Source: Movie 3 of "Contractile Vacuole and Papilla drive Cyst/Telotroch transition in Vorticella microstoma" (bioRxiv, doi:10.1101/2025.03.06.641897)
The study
The authors film resting cysts of the ciliate Vorticella microstoma (ATCC 30897, grown with Enterobacter aerogenes) after a hypo-osmotic shock. Cysts from 10-14-day cultures in V8 medium are resuspended in water to induce excystment, the change from cyst to the free-swimming stage (telotroch).

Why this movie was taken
It is one of the time-lapse recordings used to follow a single cyst. Transmitted-light greyscale, 40x objective, single panel; no fluorescent marker, and no inhibitor is mentioned for it. The cell is enclosed in a cyst wall. The printed clock counts seconds from the shock (t=0) and runs from 390.0 to 1609.2 s. Scale bar 20 µm. No structures are labelled in the frames supplied.

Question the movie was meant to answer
What changes, if any, occur in the cell and its wall after the shock, when, and where?

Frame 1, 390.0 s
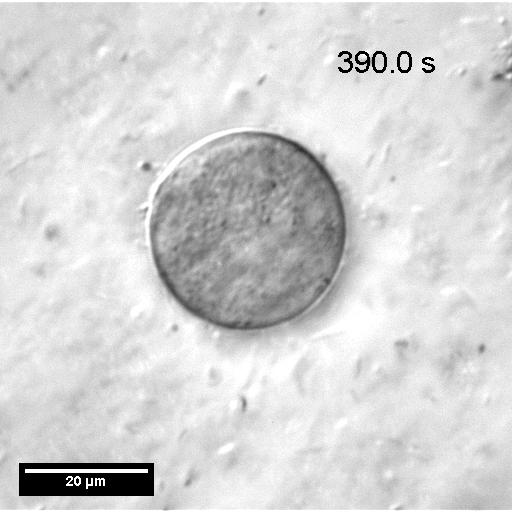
This is a resting cyst of Vorticella microstoma, a single ciliate that has given up its stalk and feeding form and sealed itself inside a secreted wall. In other ciliates, such walls are layered and shield a cell of low metabolic activity, and the macronucleus is retained. Water entering a freshwater ciliate by osmosis is normally collected by a contractile vacuole and expelled. Transfer from V8 medium to water steepens that inward gradient and serves as the cue to excyst. The experiment asks how the enclosed cell handles the water load, and whether the cell, the wall or both must change before a swimming telotroch can leave.

At 390 s, six and a half minutes after the shock, the cyst is still closed and looks quiescent. It is nearly spherical, about 32 µm across, and the granular cytoplasm fills it almost to the wall, with no obvious gap, as expected if the cell presses against its casing. The contour flattens slightly along one arc, perhaps a local feature of the wall, though the oblique shading there makes this uncertain. I can make out no clear contractile vacuole, ciliary band or rupture. The granules are probably reserves and other inclusions, and the macronucleus cannot be identified. One frame cannot show whether the cell has already swollen.

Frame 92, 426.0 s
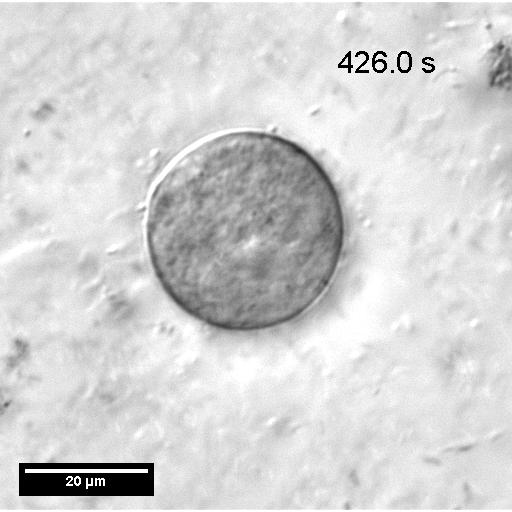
The cyst stays sealed and holds its volume through these 36 s, but its cytoplasm is not at rest. Its diameter remains about 32 µm, so any water now entering is too little to show, is balanced by export, or is resisted by the wall. The frames cannot separate these options.

The granule pattern changes substantially from one frame to the next, 2.4 s apart, while the flattened arc and a small dark mark at the opposite margin keep their places. Turning the later pattern to match the earlier one improves nothing, so the contents are not rotating as a block. The granules are being shuffled locally inside a stationary wall, by small flows or vesicle traffic. Slight focus changes could add to the effect. "Quiescent" in my earlier note therefore fits the casing better than the cytoplasm.

A small pale patch has become clearer near the cell's centre. It could be a young contractile vacuole or just a granule-poor area; a fill-and-empty cycle would be needed to decide. The wall shows no breach.

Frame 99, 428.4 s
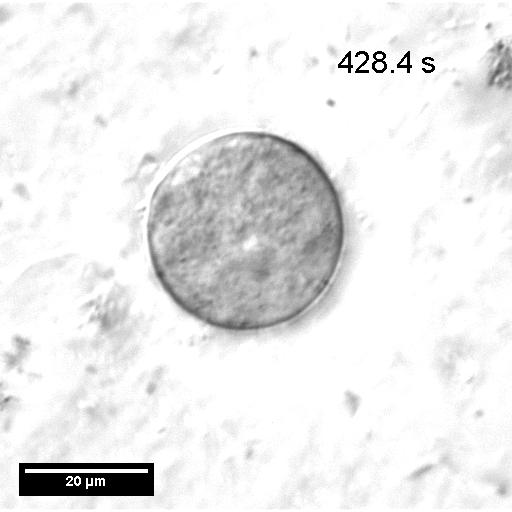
The cyst shows no biological change over these 2.4 s: it remains sealed, about 32 µm across, with its cytoplasm still filling the wall. The whole field brightens at once, outside particles included, so the paler cytoplasm should not be read as dilution by incoming water.

The main cytoplasmic landmarks keep their places. The pale central patch and the broad darker areas around it remain recognisable, so nothing has streamed across the cell in this time. The fine granules are redrawn by about as much as in any neighbouring 2.4 s step at steady brightness. That leaves my inference of local shuffling standing: it does not depend on the optical change seen here.

The central patch looks more compact and sharper, but with the exposure changing this does not show a contractile vacuole filling. Pale spots beneath the flattened arc are also clearer; they could be small vesicles or granule-poor cytoplasm. Neither region has shown a fill-and-empty cycle.

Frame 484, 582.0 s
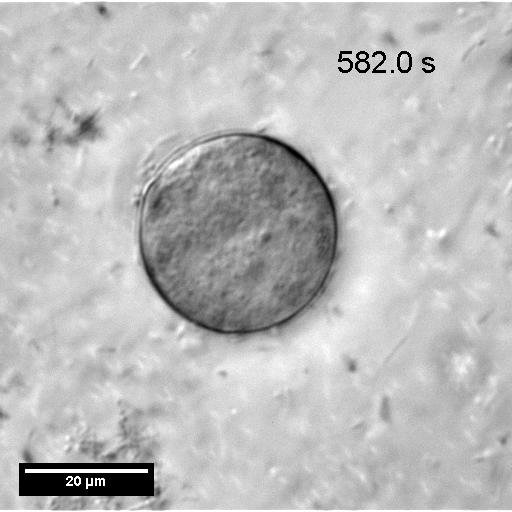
The cell may already be running a small contractile vacuole. The pale central area builds up over 10 s or more and then vanishes within 2.4 s, just after 522 s and again just after 563 s, while neighbouring cytoplasm stays level. Slow growth followed by abrupt loss is how a vacuole fills and discharges. The area is still streaky rather than round, so I hold this as probable. The interval would be about 40 s.

The cyst has not visibly swollen by almost ten minutes after the shock. Its diameter creeps from 32.2 to 32.6 µm, too smoothly and slightly to separate from focus drift. Water entry must be small, matched by export, or restrained by the wall, and no breach is visible.

Granules keep being rearranged every few seconds while the flattened arc stays put, with no turning of the contents as a whole.

Over the flattened arc, a thin outer contour now stands apart from the cell edge, probably the wall spanning a narrow gap. This corrects my "no obvious gap" there, but clearer contrast may simply have revealed a pre-existing space rather than new detachment.

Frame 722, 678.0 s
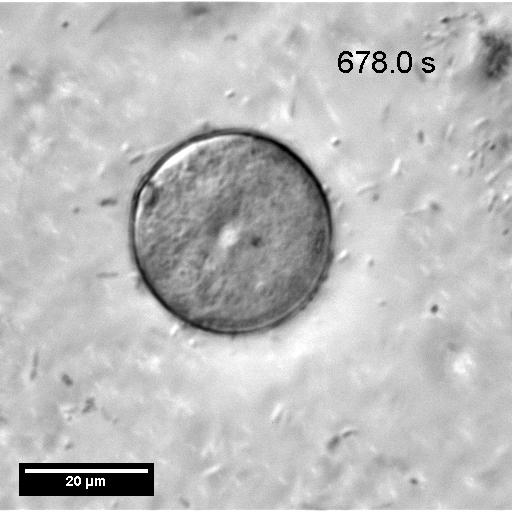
The contractile vacuole is now filling and discharging repeatedly inside the sealed cyst. A pale patch near the centre grows over some 15-25 s and is then lost within 2.4 s, just after 599, 628 and 659 s. By 659 s it has become a smooth sphere almost 4 µm across; it is gone at 661 s, starts again as a streak by 668-671 s and is round once more, about 3 µm wide, at 678 s. A dark inclusion beside it stays sharp through these losses, so focus is not the cause. Discharges come about 28-31 s apart.

Each full vacuole holds only about 30 fL, roughly 1 fL exported per second. That is tiny beside the cell, so a constant diameter does not test it.

That inclusion, a dark body near one end of the flattened arc and a granular patch at the opposite margin all roughly keep their places. Local granule movement, not turning of the contents, fits the rest of the cytoplasm.

The diameter is 32.5-33.5 µm, an increase that arrives in one step with a refocus. No breach is visible.

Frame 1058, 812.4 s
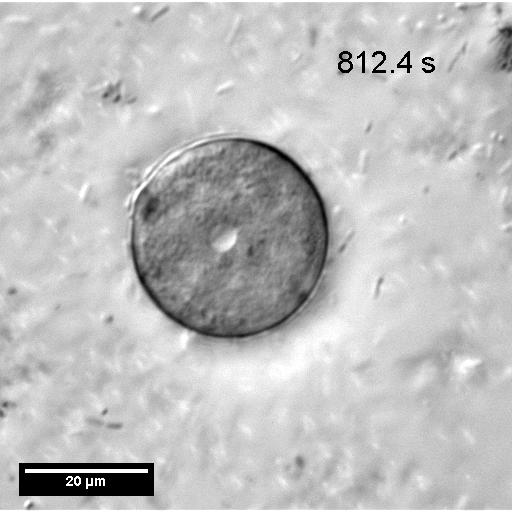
The contractile vacuole works regularly, discharging five times in these 134 s. It grows from a streak to a body 3.5-4 µm wide and disappears between successive frames just after 683, 709, 736 and 760 s, and by 788 s, so cycles last about 24-27 s. It is full again, about 4 µm across and sharply bounded, at 812 s. Filling takes most of each cycle and emptying no more than 2-5 s, which fits vesicles feeding water into the vacuole and a sudden opening to the outside.

At about 30 fL per discharge the cell exports only some 1 fL per second. That may help explain why it does not swell, but hours would be needed to move its own volume. Where the water leaves is not seen.

The wall stands out as a thin contour over the flattened arc, separate from the cell. This appears with a refocus near 783 s, as does the smaller diameter, back to about 32.4 µm, so neither shows detachment or shrinkage. The pale crescent I read as a space beneath the wall was probably largely edge optics. No breach is visible.

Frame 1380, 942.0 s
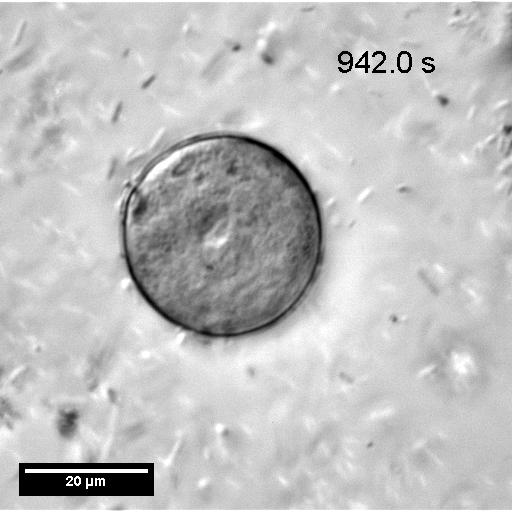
The contractile vacuole has slowed down and grown. It discharges just after 812, 846, 882 and 925 s, so its interval lengthens from about 33 to 43 s, while its full width rises from about 4.5 to 5.5 µm. Each discharge now carries roughly 85 fL instead of 30 fL. The cell therefore exports about 2 fL per second, up from about 1, so the larger vacuole is not merely one that empties less often. By 942 s it is small and irregular, with a pale arc of separate spots: it is refilling, probably from merging vesicles, after the discharge near 926 s.

The dark body beside the flattened arc stays sharp throughout, so focus cannot explain these reversals. When the vacuole vanishes near 884 and 927 s a faint pale line appears beside its site, on the side toward the flattened arc. It may be the channel that receives the water, but it is too weak to be sure.

Even a 5.5 µm vacuole holds only about 0.6% of the cell's volume, so the unchanged edge cannot test export. The cyst remains about 32.5-33 µm across and unbreached, with no clear widening of the gap at the flattened arc.

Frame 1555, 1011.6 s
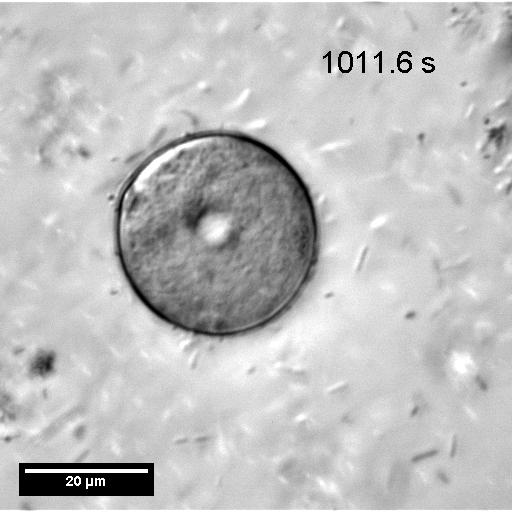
The contractile vacuole shows one complete cycle of slow filling and fast emptying. The irregular pale body at 942 s becomes smooth by about 950 s, reaches nearly 5.5 µm at 970.8 s and is gone at 973.2 s. A dark granule under the flattened arc stays sharp through that loss, so focus is not the cause. A ring of small pale spots gathers at the site by 980 s and rounds up into a full vacuole by 1011.6 s. Several separate spots merging into one body points to filling by vesicle fusion, as in other ciliates.

This discharge follows the previous one by 46 s, the slowest rhythm so far. At 80-90 fL per discharge the cell exports about 2 fL per second and would take about two hours to expel its own volume, a modest export that may help keep the cyst at 32 µm. The faint pale line beside the emptied vacuole appears again at 973 s, on the side toward the flattened arc; it is still too weak to name as the outlet.

The wall remains unbreached.

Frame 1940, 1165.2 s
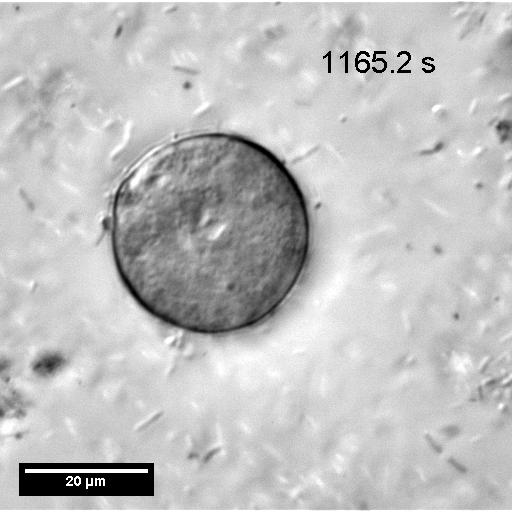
The contractile vacuole is speeding up. It discharges seven times between 1011.6 and 1165.2 s, just after 1012, 1043, 1072, 1098, 1120, 1141 and 1160 s, so its interval shortens steadily from about 31 to 19 s. Its full width stays near 5 µm at first and then rises to about 6 µm by 1160 s. Both changes raise export, from about 2 to 6 fL per second. Either more water is entering the cell or the vacuole's supply and fusion machinery is maturing; the frames cannot tell which.

At 1165.2 s the vacuole is just starting to refill: small, separate pale bodies occupy its place, five seconds after a smooth 6 µm sphere stood there.

At each loss a pale, branching streak shows for a frame beside the vacuole, toward the flattened arc, clearer now than before. It is probably the cytopharynx receiving the water. Pale bodies beneath the flattened arc have also become clearer.

The cyst remains about 32 µm across and unbreached. The wall reappears as a separate contour over the flattened arc after a focus shift, so this shows no new detachment.

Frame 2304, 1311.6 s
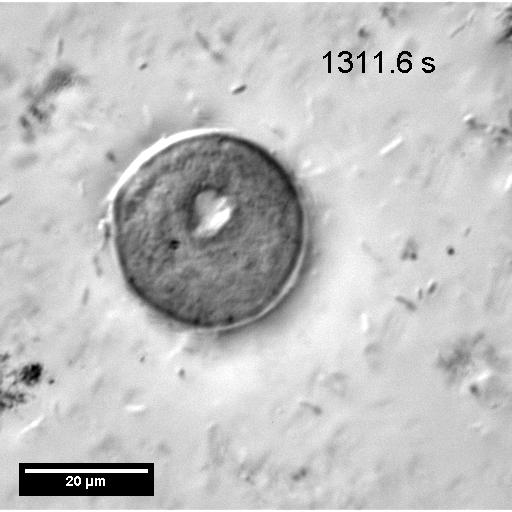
The contractile vacuole reaches a fast, steady rhythm and now shows where it empties. It discharges about every 17 s, just after 1177, 1196, 1213, 1230, 1247, 1264 and 1297 s, from a full width of about 6-7 µm. At roughly 140 fL each that is about 8-9 fL per second, several times the rate near 1000 s, so the cell is handling much more water and not merely emptying less often. One beat is irregular: the round vacuole of 1280 s turns ragged, without fully vanishing, and then swells to about 7 µm by 1297 s, as if one discharge was incomplete.

In the frame after each loss a pale branched channel appears beside the vacuole site and runs toward the flattened arc, then fades within a few seconds as the vacuole refills. The vacuole therefore empties into an internal passage, most likely the cytopharynx, leading to pale spaces beneath the arc where the oral cavity is probably forming.

The cyst stays near 32.5 µm until 1307 s. The smaller outline and bright rim at 1311.6 s accompany a refocus that also alters outside debris, so they do not show the cell shrinking from its wall. No breach is visible.

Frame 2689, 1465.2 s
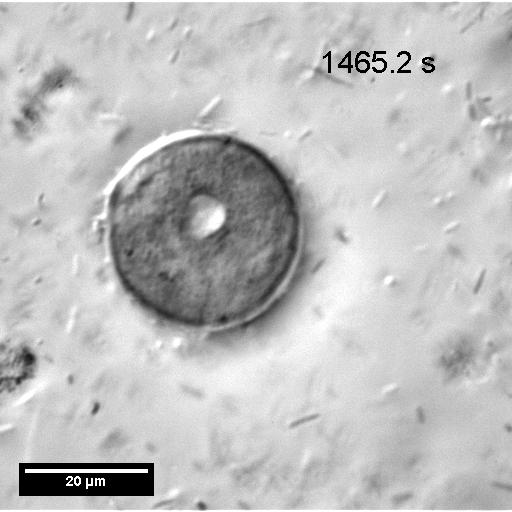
The contractile vacuole runs at its fastest inside the sealed cyst, discharging nine times in 154 s. The interval is as short as 14.4 s between 1316 and 1360 s, then about 14-19 s, with discharges near 1316, 1331, 1345, 1360, 1379, 1393, 1410, 1427 and 1444 s. The last filling then takes over 21 s and is still complete at 1465.2 s. Full width stays at about 6-7 µm, so export peaks near 10 fL per second and then eases. At that peak the cell would expel its own volume in under half an hour.

Lobes and tapers after each emptying round up as vesicles merge. Every discharge again lights a pale channel for one frame, from the vacuole toward the flattened arc, and it keeps the same branched shape each time. It is a fixed passage, probably the cytopharynx, rather than a chance space in the cytoplasm.

The dark inclusion beside the vacuole shifts outward and is lost by about 1345 s, consistent with cytoplasmic movement or a depth change. The cyst stays about 31 µm across at this focus, with its bright-rimmed arc stable and no wall breach or escaping cell.

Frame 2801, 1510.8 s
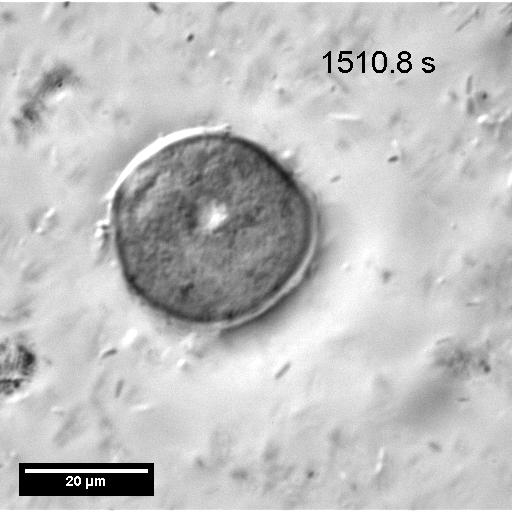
The cyst has lost its round shape, the first convincing deformation of cell and casing. After a small sideways shift by 1472 s, the margin roughly opposite the bright-rimmed arc creeps outward from about 1480 s, by 1.5-2 µm in all. By 1511 s it forms a blunt bulge beside a straightened shoulder, while the opposite margin stays put. The cyst is now about 32 µm long by 30-31 µm wide, so this is mainly a change of shape. The wall has probably begun to yield locally under pressure from the cell, though active pushing or enzymatic softening is possible. A thin contour still follows much of the bulge, and no opening is resolved.

The contractile vacuole keeps cycling but is slowing. It empties just after 1465 s and again at 1494-1499 s, 24 and about 30 s after the discharges before, and is refilling at 1510.8 s. Its full width is still about 6 µm, so export falls to about 5 fL per second, half its recent peak. Water could be building up in the cell as the bulge starts, but this may be coincidence. Each emptying again fills the pale channel leading toward the bright-rimmed arc.

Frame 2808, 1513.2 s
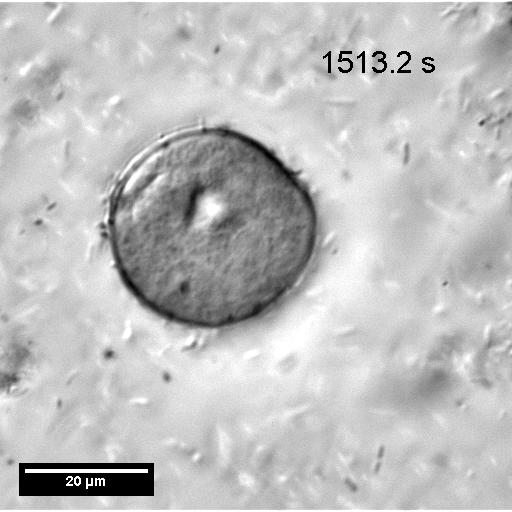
The cyst keeps its deformed, blunt-sided shape through these 2.4 s, so the bulge and straightened shoulder are real features of the cell margin rather than products of one focal plane. The whole outline looks 1–1.5 µm larger, but it expands on all sides as the focus shifts and outside particles change too, so this does not show swelling.

Over the flattened arc the wall and cell edge are again resolved as two lines about 1 µm apart, as in earlier focal planes. Around the bulge only one dark edge remains, with a short pale fragment outside it. The cell may be pressed tightly against the wall there, or the wall may be too thin or too oblique to resolve. My earlier reading of the thin contour around the bulge as intact wall is therefore insecure, although no opening or emerging cell is visible.

The contractile vacuole is probably still refilling: its irregular pale body is now fuller, about 4 µm across, though refocusing contributes to its contrast.

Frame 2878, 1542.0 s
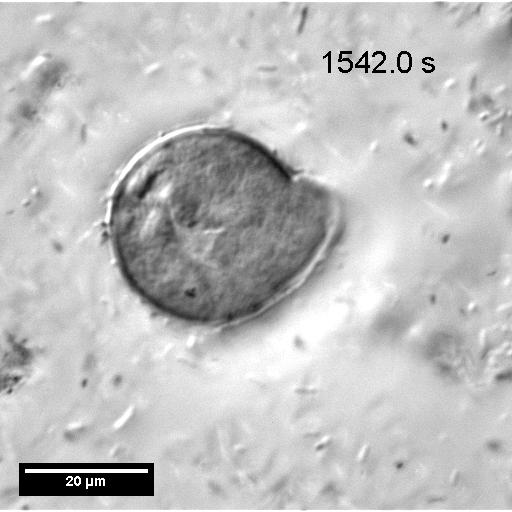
The cell is now breaking out of its cyst. Its bulging side advances slowly, under 1 µm, to about 1525 s and then faster, gaining a further 1.5 µm by 1540 s. A notch appears by 1532 s at the end of the straightened shoulder, and by 1542 s cytoplasm protrudes clearly past its starting position, while the opposite side stays put. The dark casing ends abruptly at the notch, so the wall has probably torn there. A thin contour outside a pale band still follows the protrusion, perhaps an inner wall layer or lifted flap; other ciliates can emerge within a flexible inner layer (PMC4070682).

The contractile vacuole swells to about 7.5 µm by 1539.6 s and collapses by 1542 s, some 43-46 s after its previous discharge and the longest filling for many cycles. Since the notch precedes this, that discharge did not trigger the opening. Vacuole filling may add pressure, but 7.5 µm is only about 1.5% of cell volume, so water uptake or cortical contraction may also contribute. As the vacuole empties, the branched channel beside it and elongated pale bodies beneath the flattened arc brighten together. The water is most likely passing through the cytopharynx into an opening oral cavity, on the side opposite the exit.

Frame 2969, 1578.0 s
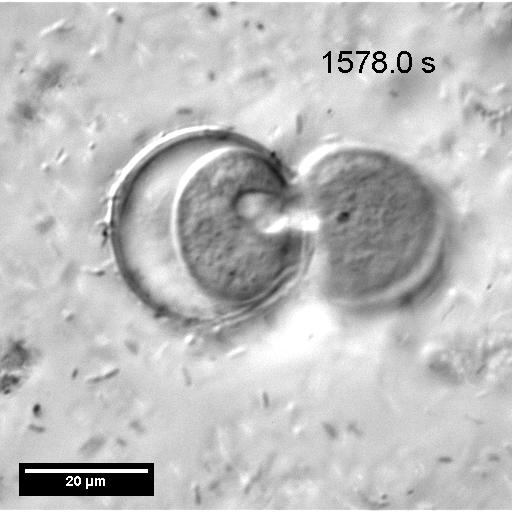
The cell is now squeezing out of its cyst, about half of it already outside. Its protrusion gains only some 2 µm by 1570.8 s, then its leading edge jumps about 15 µm within the next 7 s. The cell is pinched into two lobes, each roughly 20–26 µm across, by an opening probably only about half its width. The wall left behind keeps its round, 32 µm outline, so it is stiff and has failed locally.

The combined lobes are close to the original cell volume, so this is cell transfer rather than sudden swelling. Fluid must fill the clear space behind the cell. The contractile vacuole refilled to about 7 µm before the jump, but held only about 2% of that space, so water entering through or around the wall is likelier. Pressure there may push the cell, perhaps with cortical contraction. The pale body stretching into the neck may be the vacuole deforming.

A thin contour and pale band still cap the outer lobe, favouring a pliable inner layer over a torn flap.

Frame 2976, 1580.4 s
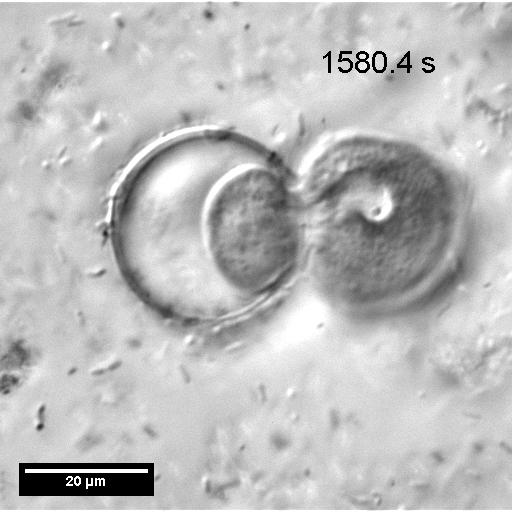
The cell is rapidly emptying itself through the opening. In 2.4 s its rear edge advances about 5 µm, the lobe inside the cyst shrinks to roughly 15 by 20 µm, and the outer lobe widens to about 29 µm. The inside share falls from nearly half the cell to perhaps a quarter, while the combined volume stays close to that of the original cell, so cytoplasm is still being transferred, not added by swelling.

The contractile vacuole is probably being dragged through the neck. Its round body had tapered into a bright streak reaching the opening at 1578 s; now the inner lobe holds no vacuole, and a hooked pale body with a tail lies in the outer lobe. The streak and hook are therefore best read as the stretched vacuole, perhaps with part of the cytopharynx beside it, and not as a discharge, although some loss of fluid cannot be excluded.

The wall stays round and stiff, so it is not squeezing the cell out. Fluid pressure behind the smooth rear may push it. Cortical tension could help, because the smaller, more curved lobe would tend to drain into the larger. The pliable layer still caps the outer lobe and moves outward with it.

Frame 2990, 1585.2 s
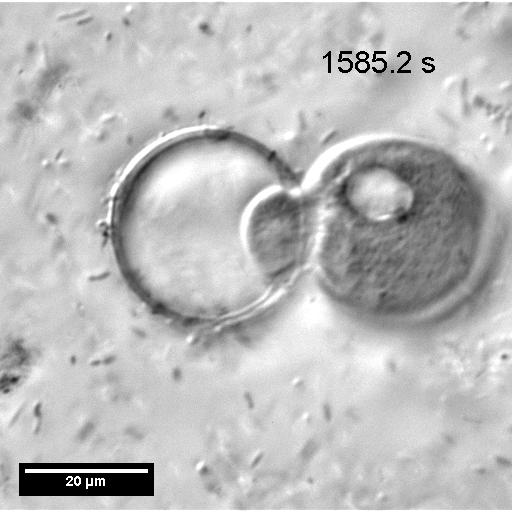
The cell has almost finished leaving its cyst, and its transfer is slowing. The rear edge advances about 3 µm in each of two successive 2.4 s steps, against 5 µm in the step before. The lobe still inside is a cap roughly 9 by 15 µm, under a tenth of the cell, while the outer lobe is near 29 µm across. The opening is still about 13 µm wide and the empty casing stays round, so the wall still restricts the cell without squeezing it.

The hooked pale body widens, loses its tail and becomes a smooth oval of about 9 by 11 µm, as expected of a contractile vacuole that was stretched through the neck and is rounding up under its own membrane tension. It holds perhaps 450 fL, more than at any earlier peak. It has gone 43 s without discharging, and at the 5-10 fL per second of recent cycles that alone would store some 200-450 fL; flattening of the cell could inflate the estimate, and other fluid spaces may have merged with it.

The pliable layer still encloses the leading side, so the cell is not yet free.

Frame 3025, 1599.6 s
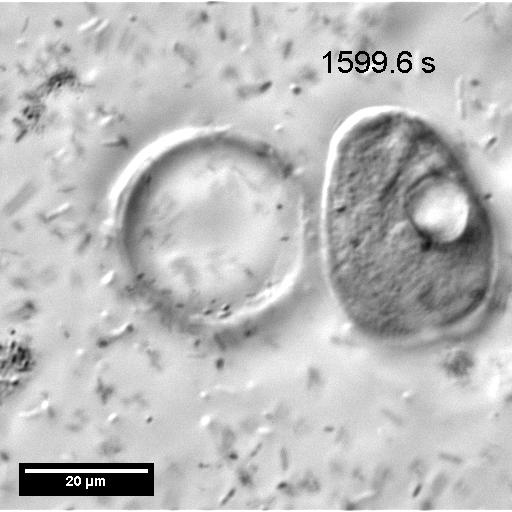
The cell has escaped its cyst. Its last, still-pinched part slips out between 1585.2 and 1587.6 s, and the cell springs into an ovoid about 37 by 26 µm. It shifts outward and turns, settles back slightly by 1590 s, then holds its place and shape. Release from the narrow opening explains the sudden rounding, and the lack of travel afterward argues against effective swimming yet. The stiff casing stays round and empty, with a straight side where the opening was, probably its rim seen edge-on or a flap relaxing back.

The vacuole becomes a sphere about 9-10 µm across and shows no discharge. None has been seen since 1542 s, so this filling already outlasts every earlier cycle, which took 14-46 s. Pale slits beside it resemble the channel that lit up at each discharge inside the cyst, and lead toward the end of the cell that left last. They are probably the cytopharynx and oral cavity, so the cell seems to have emerged with its oral region trailing.

A loose contour persists at the cell's far end. It may be the remaining pliable layer, though ciliature cannot be excluded; no individual cilia are resolved.

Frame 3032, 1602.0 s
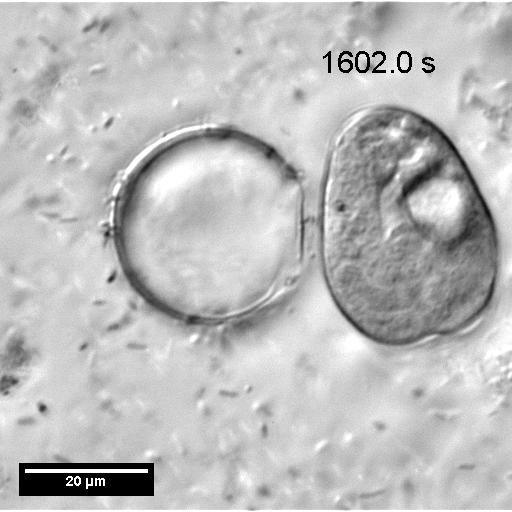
The freed cell does not visibly move or change shape over these 2.4 s. Outside particles change too, so the sharper detail comes from refocusing. It remains an ovoid of about 37 by 27 µm, with a vacuole still 9-10 µm across and no discharge. Pale channels curve past the vacuole toward a pale space at the end that left the cyst last. They have the place and form of the passage that filled at each discharge inside the cyst, so cytopharynx and oral cavity is now the best reading, although cilia are not resolved.

The empty casing shows how it failed. Its wall, roughly 1.5 µm thick, keeps its curvature but stops abruptly at two ends about 18 µm apart, so the break was local. A much thinner, sharp straight line spans most of this gap. That favours a remnant thin layer or flap over my rim explanation, though a rim seen edge-on is not excluded. Near one end the wall splits into two lines, consistent with layering.

At the cell's far end, the loose contour now lies close to the surface except over a shallow indentation. It is therefore weaker evidence that a pliable layer still encloses the cell.

